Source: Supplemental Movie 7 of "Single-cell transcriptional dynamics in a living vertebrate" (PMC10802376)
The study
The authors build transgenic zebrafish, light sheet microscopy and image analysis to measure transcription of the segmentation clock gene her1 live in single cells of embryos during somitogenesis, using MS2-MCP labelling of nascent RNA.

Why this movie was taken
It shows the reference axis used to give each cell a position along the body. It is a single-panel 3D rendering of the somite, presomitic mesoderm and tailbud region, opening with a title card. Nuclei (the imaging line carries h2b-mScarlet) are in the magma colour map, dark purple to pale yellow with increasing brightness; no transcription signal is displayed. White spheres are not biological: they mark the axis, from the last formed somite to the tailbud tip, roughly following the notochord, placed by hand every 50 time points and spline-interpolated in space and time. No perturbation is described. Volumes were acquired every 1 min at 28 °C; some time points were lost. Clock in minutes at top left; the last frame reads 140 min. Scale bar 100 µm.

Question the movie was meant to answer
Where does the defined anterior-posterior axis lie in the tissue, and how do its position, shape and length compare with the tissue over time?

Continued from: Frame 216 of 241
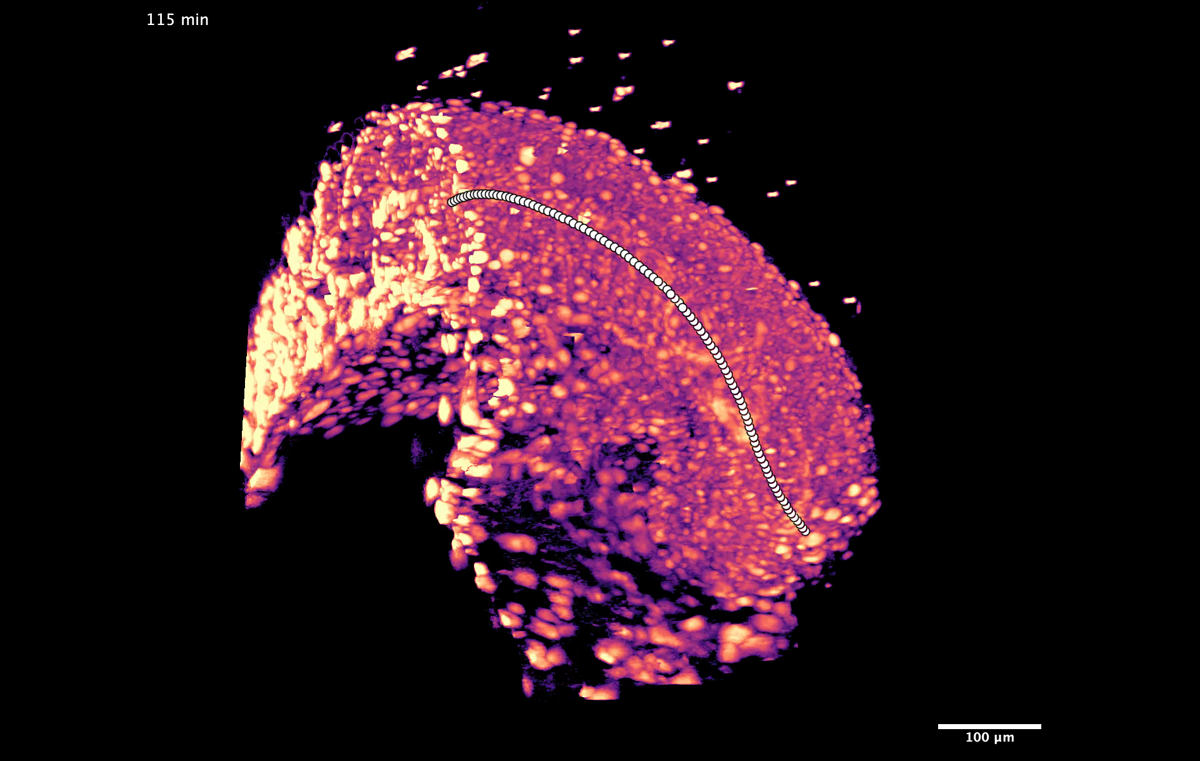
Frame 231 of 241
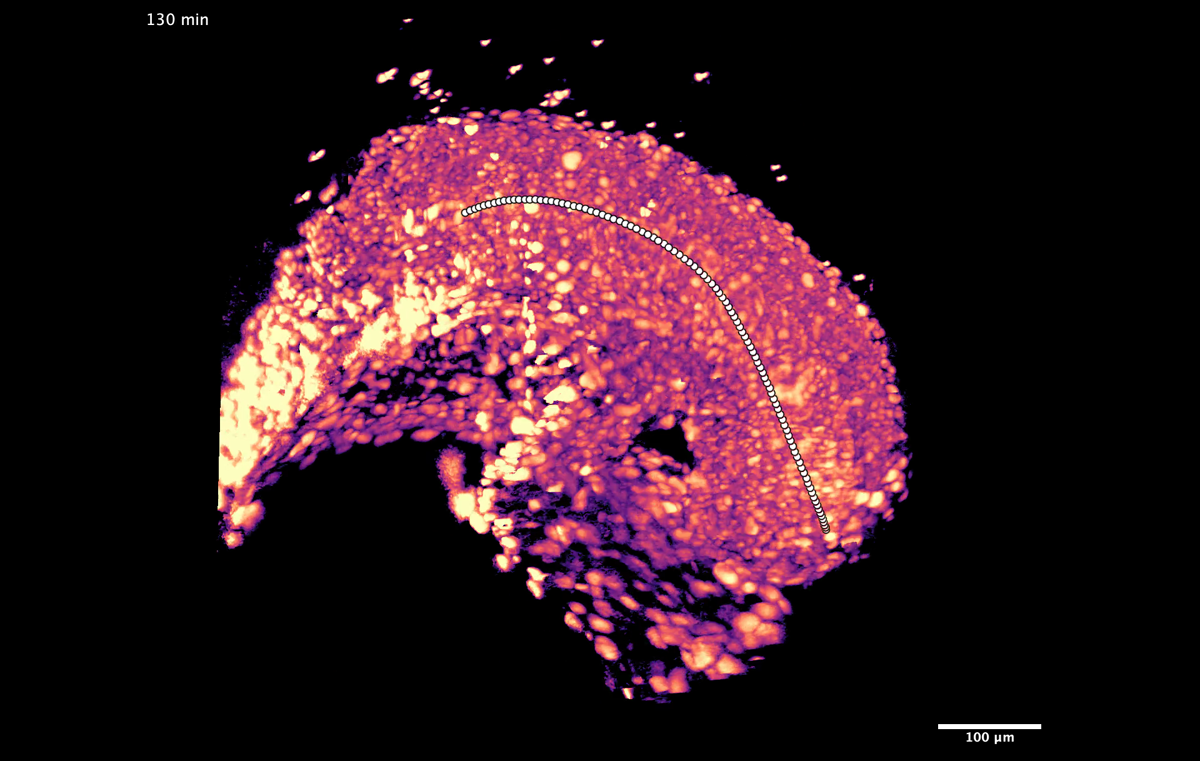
A gap has opened between the posterior body and the yolk-side tissue. The nucleus-poor pocket becomes an opening some 50 µm across, with elongated nuclei along its yolk-side edge. A companion rendering of this embryo from a fixed viewpoint shows the same opening clearing over the same minutes, so the change is not just the turning view. The tissues may be separating over unlabelled yolk or fluid as the tail begins to come away, although a slight roll of the embryo could also clear the line of sight. Because no nuclei cover it, an enclosed Kupffer's vesicle is less likely.

Growth over these 15 minutes, about half a somite period, was probably slight. The axis's projected path rises from about 505 to 525 µm, largely with the turn, and its end stays roughly 40–45 µm inside the tailbud margin.

The bright flank streak crosses the axis steadily, from its yolk side to about 20–25 µm beyond it. This confirms that the two lie at different depths, with the axis probably deeper near the midline. The posterior S-bend is almost gone, though outer tissue never shared it; hand placement, interpolation or viewing angle remains likelier than the midline straightening. No new somite boundary or complete tailbud lift-off is resolved.

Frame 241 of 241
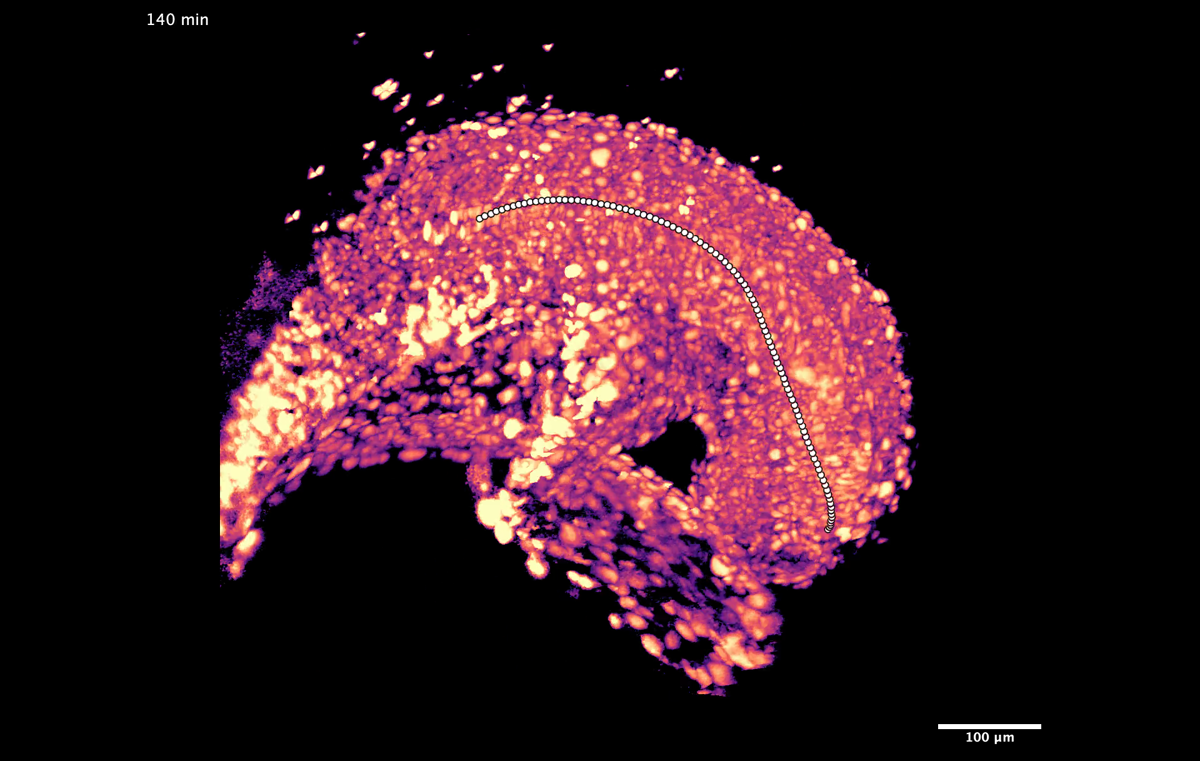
The posterior body probably kept extending slowly over these 10 minutes, about a third of a somite period, but the axis's projected path changes little, from about 525 to 535 µm. Its anterior end shifts 15 µm tailward while bright nuclei nearby shift about twice as far, so rotation explains this better than a new segment boundary.

The posterior tip, where spheres were stacked, opens into a short yolkward hook. The axis therefore probably bends in depth there, perhaps following the tailbud around the yolk, although hand placement could also produce it. The tip remains roughly 45–50 µm inside the margin.

The yolk-side gap widens to about 75 µm, mostly in the first half of the interval, and is edged by elongated nuclei. A companion fixed-view rendering of this embryo keeps the gap open with little change in size over these minutes. The opening is therefore real and persistent, while its further widening here is probably mostly the continuing turn; whether it marks tail separation remains open.

Across 140 minutes, the axis stays inside the body and follows its overall curve, supporting it as a positional ruler. True elongation, and whether its anterior end tracks the newest somite, cannot be established from this rotating view.

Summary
Tailbud progenitors feed the presomitic mesoderm, whose anterior end is cut into somites. From other work, clock oscillations slow as cells move relatively anteriorward, so a cell's position between tailbud and newest somite is needed to interpret its transcription. In this movie the embryo's posterior body curves over the yolk from 0 to 140 min. Around 43–56 min, a near face-on view showed crowded bands, probably the two strips of paraxial mesoderm, flanking a dimmer axial strip and merging into the tailbud. By 86 min a side view showed the body's convex curve, with the axis running yolkward of the dim strip. Between about 117 and 130 min a gap opened between the posterior body and the sparse yolk-side tissue. The view turned throughout, but a companion fixed-view rendering of the same embryo shows real movement: flank nuclei slid about 40 µm tailward along the arch in each of the intervals 30–56 and 56–86 min, then only about 10 µm per 20 min. About four to five somite periods should have passed at 28 °C, yet no new boundary, division or complete tailbud lift-off could be followed.

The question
The movie answers this partly. Location and shape are shown best: the axis runs near the midline (43–56 min), appears deeper than the flank tissue (115–130 min), and follows the body's arch to 140 min. Companion movies place most her1-transcribing cells yolkward of the axis's starting path, in the flank, so the axis indexes presomitic cells lying beside it. Its posterior end stays about 25–50 µm inside the visible tailbud margin. The S-bend around 105 min probably reflects hand placement or interpolation; the apparently uneven sphere spacing is only overlap, since the centres are regular where they can be resolved. Length is not answered: the projected path goes from about 500 µm to 425–430 µm (56 min), then 535 µm (140 min), largely tracking rotation. These are minimum values for the true path. The axis measures unsegmented tissue rather than total growth: from 16 somites on, zebrafish presomitic mesoderm shortens even while it elongates, because segments leave faster than tissue extends [PMC7612712]. The anterior match to the newest somite is untested, because boundaries are unresolved, and the notochord itself cannot be identified.

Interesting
1. A gap opens beside the yolk-side tissue between about 117 and 130 min and looks about 75 µm wide by 140 min, edged by elongated nuclei. A fixed viewpoint shows it opening at the same time, so confidence that it is a real change is high. Confidence that it is early tail detachment is low to moderate; a small roll of the embryo could also clear a path past unlabelled yolk. Optical sections with a membrane label would decide.

2. Nuclei grade from small and crowded in the body to large, sparse and irregular over the yolk. This probably separates embryonic tissue from yolk syncytial layer and covering epithelium. Confidence is moderate for the contrast's cellular basis, low for individual identities. Yolk syncytial and periderm markers, with nuclear volume measurements, would test it.

3. A bright flank streak persists from about 105 to 140 min. It could be denser paraxial cells, higher H2B-mScarlet or condensed chromatin; depth-dependent brightness is also possible. Confidence in a real cell difference is low. Segmenting nuclei in the raw volumes, with a tbx6 reporter and phospho-histone H3 staining, would distinguish these.

